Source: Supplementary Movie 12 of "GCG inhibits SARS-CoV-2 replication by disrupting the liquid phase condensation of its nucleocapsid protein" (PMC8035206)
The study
The authors purify the N protein of SARS-CoV-2, which binds RNA and helps package the viral genome, mix it with viral RNA in a dish, and compare versions of N found in sequenced virus genomes. They also study N in cultured human cells.

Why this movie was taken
It shows the reference version, with arginine at position 203 and glycine at 204 (R203/G204). A separate movie shows the R203K/G204R version under the same conditions. There are no cells here: recombinant N fused to the fluorescent protein mEGFP (20 µM) is imaged by time-lapse in a glass-bottom dish with a 60-nucleotide piece of viral RNA labelled with Cy5 (40 ng/µl). The assay buffer is given as phosphate with 150 mM NaCl, pH 6.5. Green should be N-mEGFP and red the Cy5 RNA, with overlap yellow to orange; the colour assignment is inferred, not stated. Single panel; no clock or scale bar is visible in the frames seen, and the frame interval is not given.

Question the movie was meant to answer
How are this version of N and the viral RNA distributed in the field, and does that change over time?

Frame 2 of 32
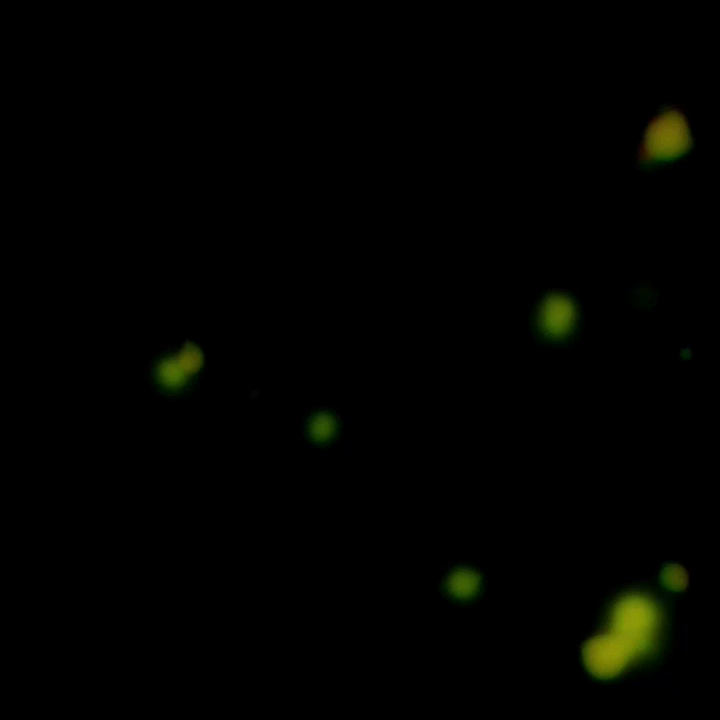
Purified N and a short viral RNA have already condensed together into separate micrometre-scale bodies (probably; there is no scale bar), leaving the solution between them almost dark, though display contrast may hide a dilute pool. N has two folded domains, one that binds RNA and one that dimerises and also binds RNA, joined by a flexible serine/arginine-rich linker that carries residues 203 and 204. In other work, many weak contacts between these positively charged regions and the RNA backbone drive N to phase-separate, a behaviour thought to help compact the genome. Here N is in roughly tenfold molar excess over the 60-mer, so each RNA could bridge several N molecules.

Most bodies carry both N-mEGFP and Cy5-RNA signal, so the RNA partitions with the protein; the apparent RNA share varies, and the offset edges on some may come from drift between channel exposures. Single bodies are mostly rounded, as surface tension would make a liquid. Two pairs touch or overlap, the larger with a waist still visible: they could be fusing, stuck together, or lying at different heights. The movie will test whether reference N condensates move, merge and relax, or stay put, for comparison with R203K/G204R.

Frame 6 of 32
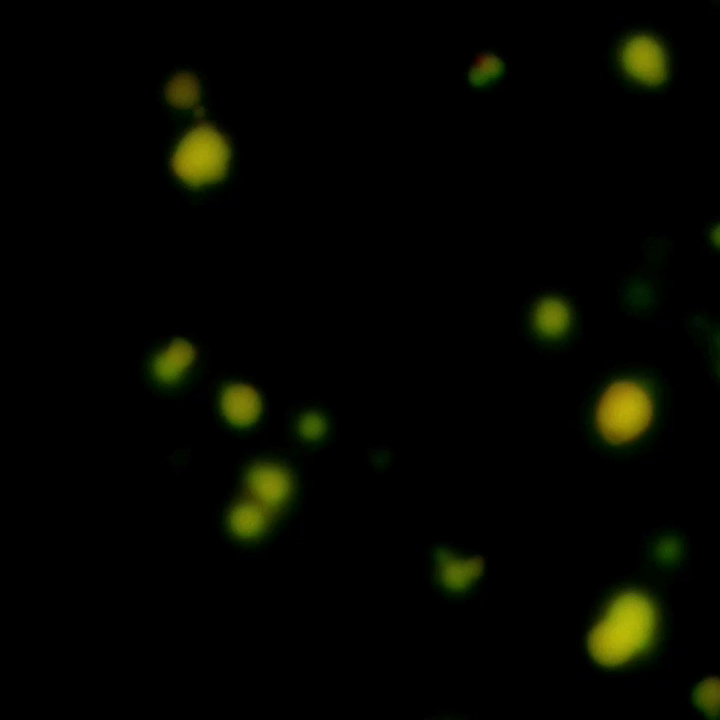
N-RNA condensates are coalescing slowly, like a viscous liquid, while more of them collect in the focal plane. The larger touching pair left open earlier now looks like true fusion: its waist fills in step by step and its long axis shortens by about a sixth since frame 2, leaving a bean-shaped body. Surface tension would drive this, with N-N and N-RNA contacts breaking and re-forming as material flows.

The newcomers appear between consecutive frames already large and carrying both N and RNA, then soon come to rest. They therefore probably condensed in solution and sank onto the glass, rather than nucleating and growing here. One RNA-rich arrival is blurred, with mismatched N and RNA outlines, then sharp, rounded and about one body width away a frame later, as expected if it was still settling between exposures.

Merging is uneven. A newly arrived pair below centre, split by a clear cleft, starts to fuse: its neck thickens and its halves draw slightly closer within two frames. The small two-lobed body at the left also becomes more compact, but a small three-lobed body keeps its lobes. Simple liquids would relax faster when small, so those lobes may be merely touching, at different heights, or stiffer.

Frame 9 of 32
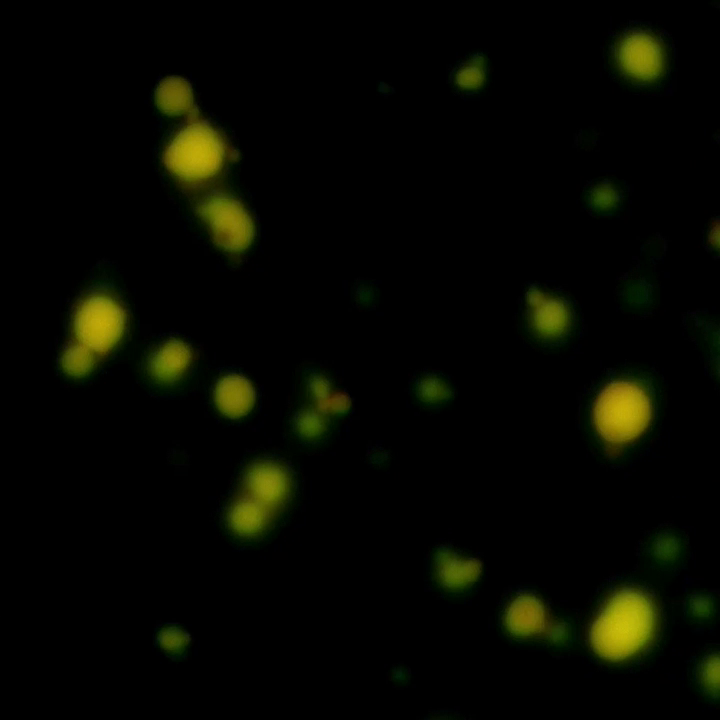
Reference N-RNA condensates keep arriving and slowly merging, and larger contact clusters are building up. The fused bean has relaxed to a nearly smooth oval, and two single elongated bodies have also rounded. A small two-lobed body left of centre has become more compact, so at least some docked bodies are liquid enough to coalesce, which softens my earlier hint of stiffness. The pair below centre goes on merging too, its cleft shallower and its halves about a tenth closer, while the three-lobed body barely changes.

Newcomers again appear already large, and several lie against residents: a composite body beside the big upper-left condensate, then a large body that gains a small neighbour one frame later. This fits continued settling plus sticking on contact. That upper-left condensate and its smaller partner have moved closer together, with a tiny body between them. The tiny body may act as a liquid bridge, its surface tension pulling them in, though loose drift on the glass could do the same. Both N and RNA remain in most bodies.

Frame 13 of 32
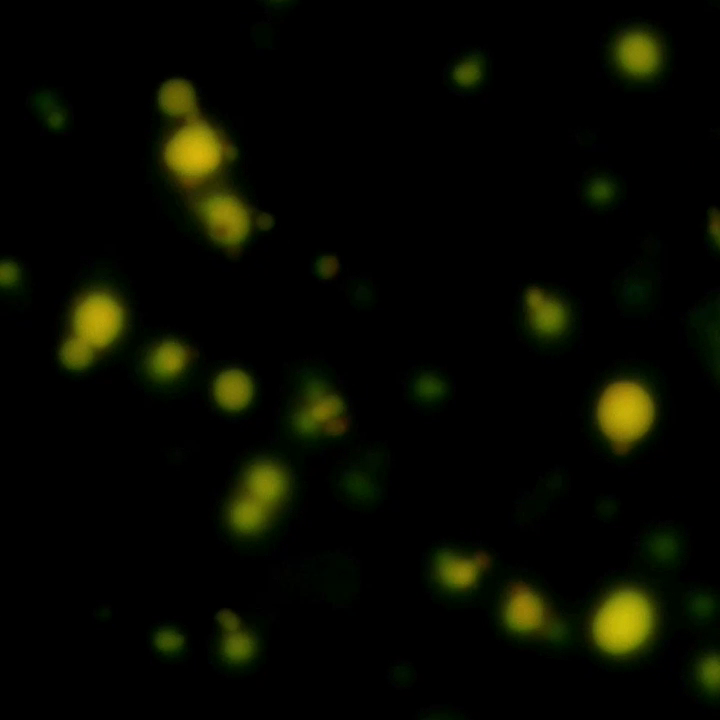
Large N-RNA condensates keep relaxing, while most newcomers are now small and stick to bodies already there. Bigger bodies sink faster, so smaller late arrivals fit a suspension settling out. Small bodies appear for one frame in the open solution and are gone the next, probably still diffusing. Others stay as RNA-rich lobes on the central cluster, on the lobed body toward the lower edge and on its neighbour. Their separated N and RNA outlines may reflect movement between exposures, so they need not be richer in RNA.

The large lower-right oval rounds further, and the upper-left chain draws slightly closer, as capillary pull would predict. The pair below centre also goes on merging, its halves about another tenth closer and its cleft shallower, and the notch between the two left-hand bodies begins to fill. Yet several small lobes persist. Contact alone therefore does not guarantee rapid fusion here; stiffness, surface adhesion or different heights could each hold bodies apart. Faint, blurred bodies that stay put lie outside the focal plane, so their apparent lack of RNA is unreliable.

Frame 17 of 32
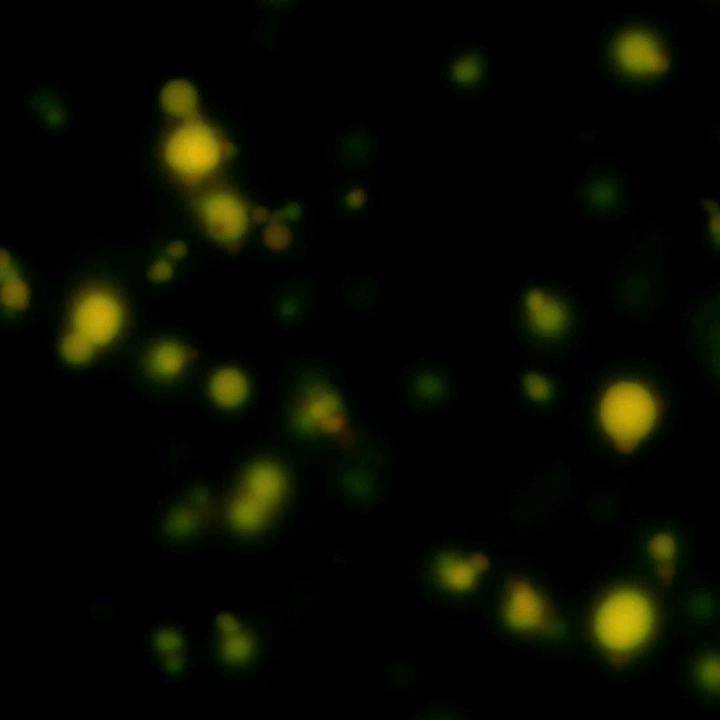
Reference N-RNA condensates are now gathering mostly by sticking, while fusion continues slowly in a few. Small bodies arrive as loose doublets and chains beside the left-hand pair, near the lower tip of the upper-left chain and at the left edge. The doublet near the left-hand pair keeps its gap once it stops moving. The largest lower-right body is now almost round, although a small lobe has docked beneath it, and in the left-hand pair the notch keeps filling as the whole body shortens. The pair below centre still shows a cleft, shallower than before, though growing blur helps to smooth it, and a faint cluster has settled beside it. It is relaxing far more slowly than the lower-right body; resistance to flow or adhesion to the glass could explain the lag.

Several newcomers first show N and RNA side by side, then overlapping within a frame, supporting motion between exposures. That cannot easily explain RNA-rich lobes and one small round body that stay put for two or more frames, so I should qualify my earlier note: these could carry relatively more RNA, or sit where the two channels focus differently.

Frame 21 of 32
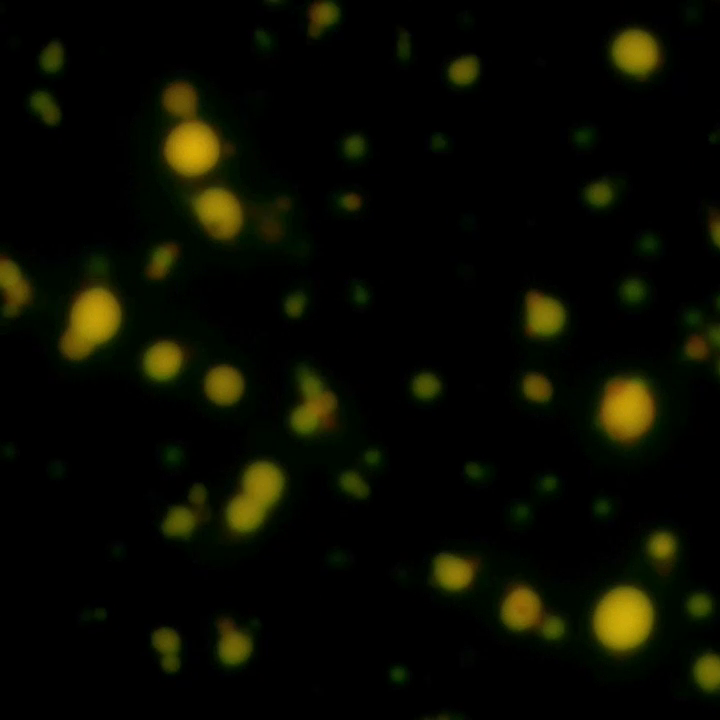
The N-RNA condensates themselves change little here. Nearly all of the apparent burst of small bodies comes in one step across the whole field, as expected from a shift of focus rather than new condensation. Haze sharpens into rounded bodies, several of which also carry RNA, confirming that blur had made them look RNA-poor. The accompanying stronger RNA tint is therefore not evidence of RNA uptake.

The new plane shows condensates at different heights: the small group beside the upper-left chain fades as its neighbours sharpen, and small lobes vanish from the large lower-right and upper-right bodies, so I cannot call those absorbed. The big touching pair sharpens in both halves yet keeps its waist, so height alone probably does not explain its cleft; slow flow or adhesion to the glass remain likelier.

Real arrivals continue modestly: small bodies dock before the shift, and another appears at the upper left after it. My count of earlier newcomers may also include some focus effects.

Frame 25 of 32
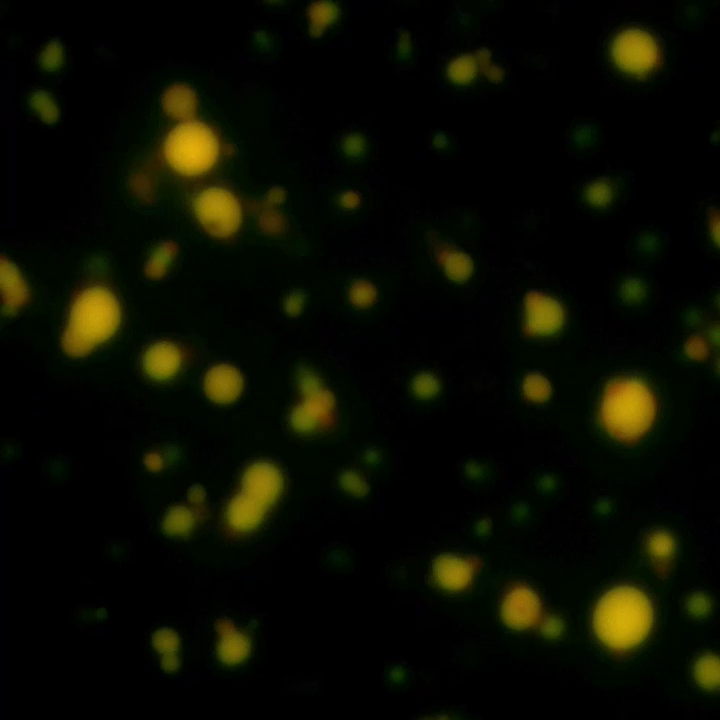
Reference N-RNA condensates can still flow and fuse late in the movie. At the left, the smaller body that docked on a large one back at frame 9 is being drawn in gradually: the junction has filled frame by frame without a sudden step, leaving a smooth pear shape that goes on shortening. Steady filling over many frames suggests that the two surfaces bridged early and that slow internal flow, as N-N and N-RNA contacts break and re-form, now sets the pace. In other work, wild-type N-RNA droplets also fuse slowly, and N exchanges slowly inside them (PMC7820290). A small oval to the left of the large right-hand condensate rounds up slightly. The waist of the big touching pair becomes a little shallower, but the triangular body and the lower-left doublet hardly change.

Settling also continues: focus on the residents stays steady, so newcomers are probably real arrivals. One in the central area is blurred, with N and RNA offset, then sharp and round with both a frame later, where only faint N signal lay before. Others land against neighbours, including a small doublet beside an upper condensate, so sticking still outpaces merging.

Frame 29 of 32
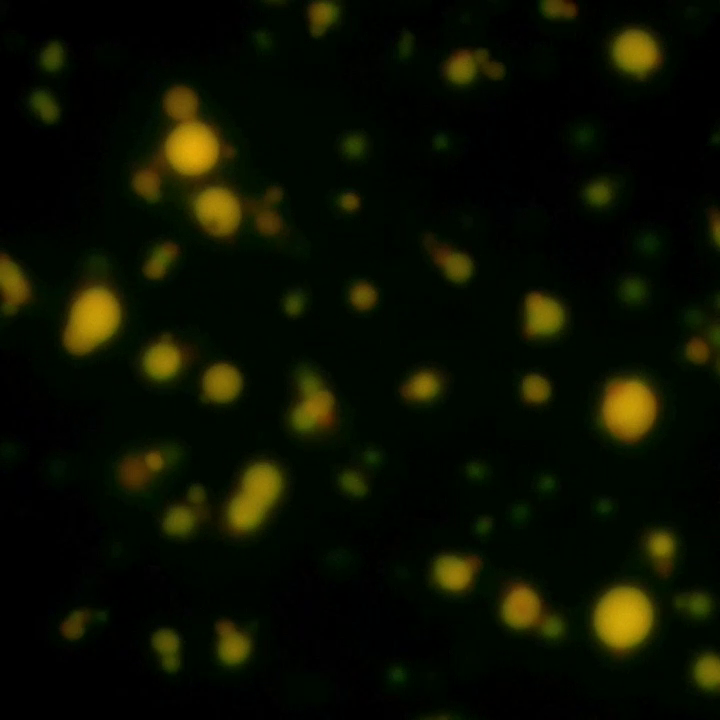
Reference N-RNA condensates are still landing and sticking, but little of what lands fuses. The clearest case is right of the central cluster: a small round body that already carried both N and RNA gains signal from both in one step, RNA more than N, together with an RNA-rich side lobe, then holds that shape. Stationary neighbours keep their own N-to-RNA balance, so an N-RNA droplet probably landed on or against it; RNA uptake from solution should have been more gradual and widespread.

Other arrivals dock beside small residents at the left and lower left, and tiny buds appear on two round mid-left condensates. The left newcomer stays blurred and RNA-tinted for three frames while the residents stay sharp, so it is probably held at another height, and its tint may partly reflect channel focus.

Flow has not stopped: the pear at the left shortens slightly, as surface tension would drive, the waist of the big touching pair becomes shallower still, and the upper-left condensate and its small upper partner have almost met. Yet the triangular body keeps its corners, so relaxation remains uneven.

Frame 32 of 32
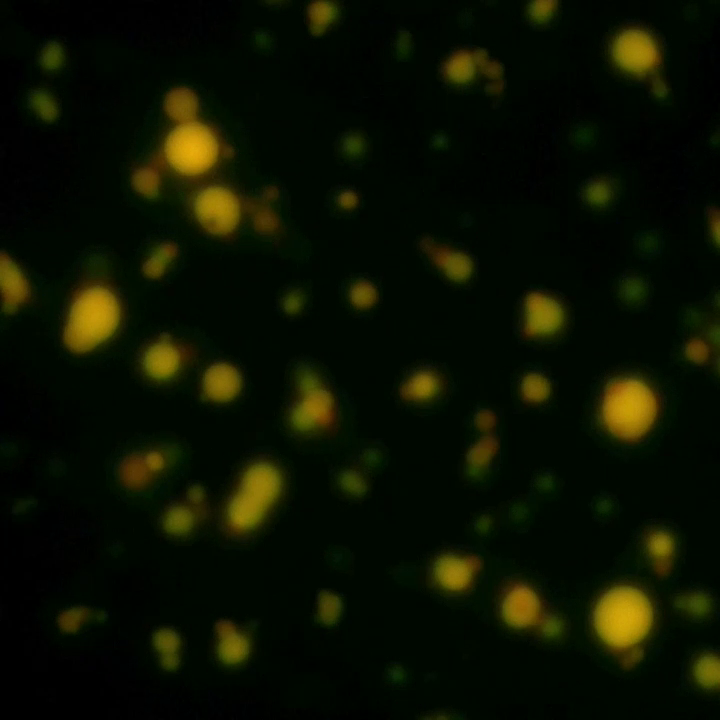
The N-RNA condensates go on coalescing to the end, each pair at its own pace. The big touching pair below centre ends as a nearly straight-sided rod, the latest step in a gradual filling of its waist that began when it arrived. It is still almost twice as long as wide, whereas the lower-right pair, slightly larger, has become practically round. Greater stiffness, or stronger adhesion to the glass, could hold the rod back. The triangular body and lower-left doublet still hold their shapes. In the upper-left chain, the largest condensate and its small upper partner now appear to meet, after closing steadily since frame 6, but have not visibly merged.

Condensates also keep arriving. One lands alone at lower centre and stays, and a small cluster docks under the largest lower-right body. In the last frame a chain with both N and RNA appears at a faint N-dominated body right of centre, perhaps already assembled in solution. A faint haze of N signal, with almost no RNA, has spread between the bodies; it may be light from condensates above the focal plane or dilute N.

Over the movie, reference N and RNA remain together in discrete, mostly rounded condensates. The field fills mainly by settling and sticking, with slow, uneven fusion.

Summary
N has RNA-binding and dimerising domains joined by a flexible linker that carries R203/G204. In other work, many weak N-RNA and N-N contacts drive it to condense with RNA. Here, separate bodies carrying both N-mEGFP and Cy5-RNA already exist at frame 2, so their nucleation was not filmed. The movie has no clock, so times are frame numbers.

The field fills from seven or eight bodies at frame 2 to about fifty at frame 32. Many appear already large, so they probably formed in solution and settled. A focus shift between frames 19 and 20 also revealed some, which inflates the apparent increase.

Condensates flow, but unevenly. The lower-right pair becomes an oval by frame 9 and is nearly round by frame 17. The left-hand pair, in contact from frame 9, merges gradually into a pear and then a shorter oval by frame 32. The pair below centre, present from frame 4, fills its cleft gradually throughout and ends as a rod. Several small doublets and clusters never round up, so sticking outpaces fusion.

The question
Reference N and the RNA are concentrated together in discrete, mostly rounded condensates, with little visible signal between them (frames 2, 9, 17, 25) beyond a faint N haze late on (frames 28–32). They stay together, while the bodies become more numerous, some fuse and round, and others collect into clusters without forming a continuous network.

The movie answers clearly for co-localisation and for change over time. It answers only partly for amounts: focus, display contrast and channel offsets limit the apparent RNA share, and a dilute pool could be hidden. Without an interval or scale, no absolute fusion rate follows. It cannot show any effect of R203K/G204R, which needs the companion movie.

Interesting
1. Merging pairs relax smoothly but at very different rates. The lower-right pair's length-to-width ratio falls from 1.9 to 1.3 in seven frames (2–9), while the similar-sized left-hand pair needs frames 9–32 to go from 1.9 to 1.4. Pairs already touching by frame 2 relax fastest, so condensates may stiffen with age, as reported for N-RNA in other work (PMC7820290); glass adhesion could also differ. I am confident of the variation, not of its cause, with so few pairs. Optical-tweezer fusion of droplets of known age, away from glass, would separate these.

2. Composition looks uneven inside or on some condensates. RNA-rich lobes persist on several, and the lowest large body of the upper-left chain keeps a dim pocket (frames 7–32) where N is about a fifth lower and RNA is reduced less. It could be a trapped solution-filled void, a slowly mixing region or something lying above or below. Confidence is low to moderate, given focus and channel offset. Simultaneous two-channel confocal stacks, swapped dyes and FRAP of each component would test this.

3. In the upper-left chain, the largest body and its small upper partner close steadily from frame 6, when a small body already sits in the gap, until they meet near the end; their centres come about 40% closer. Several separate pairs elsewhere keep their spacing, so whole-field drift is not the cause. The small body could act as a capillary bridge, though local sliding on the glass is possible. The approach is clear; the mechanism is a guess. Tracking bridged and unbridged pairs on passivated and bare glass would test it.

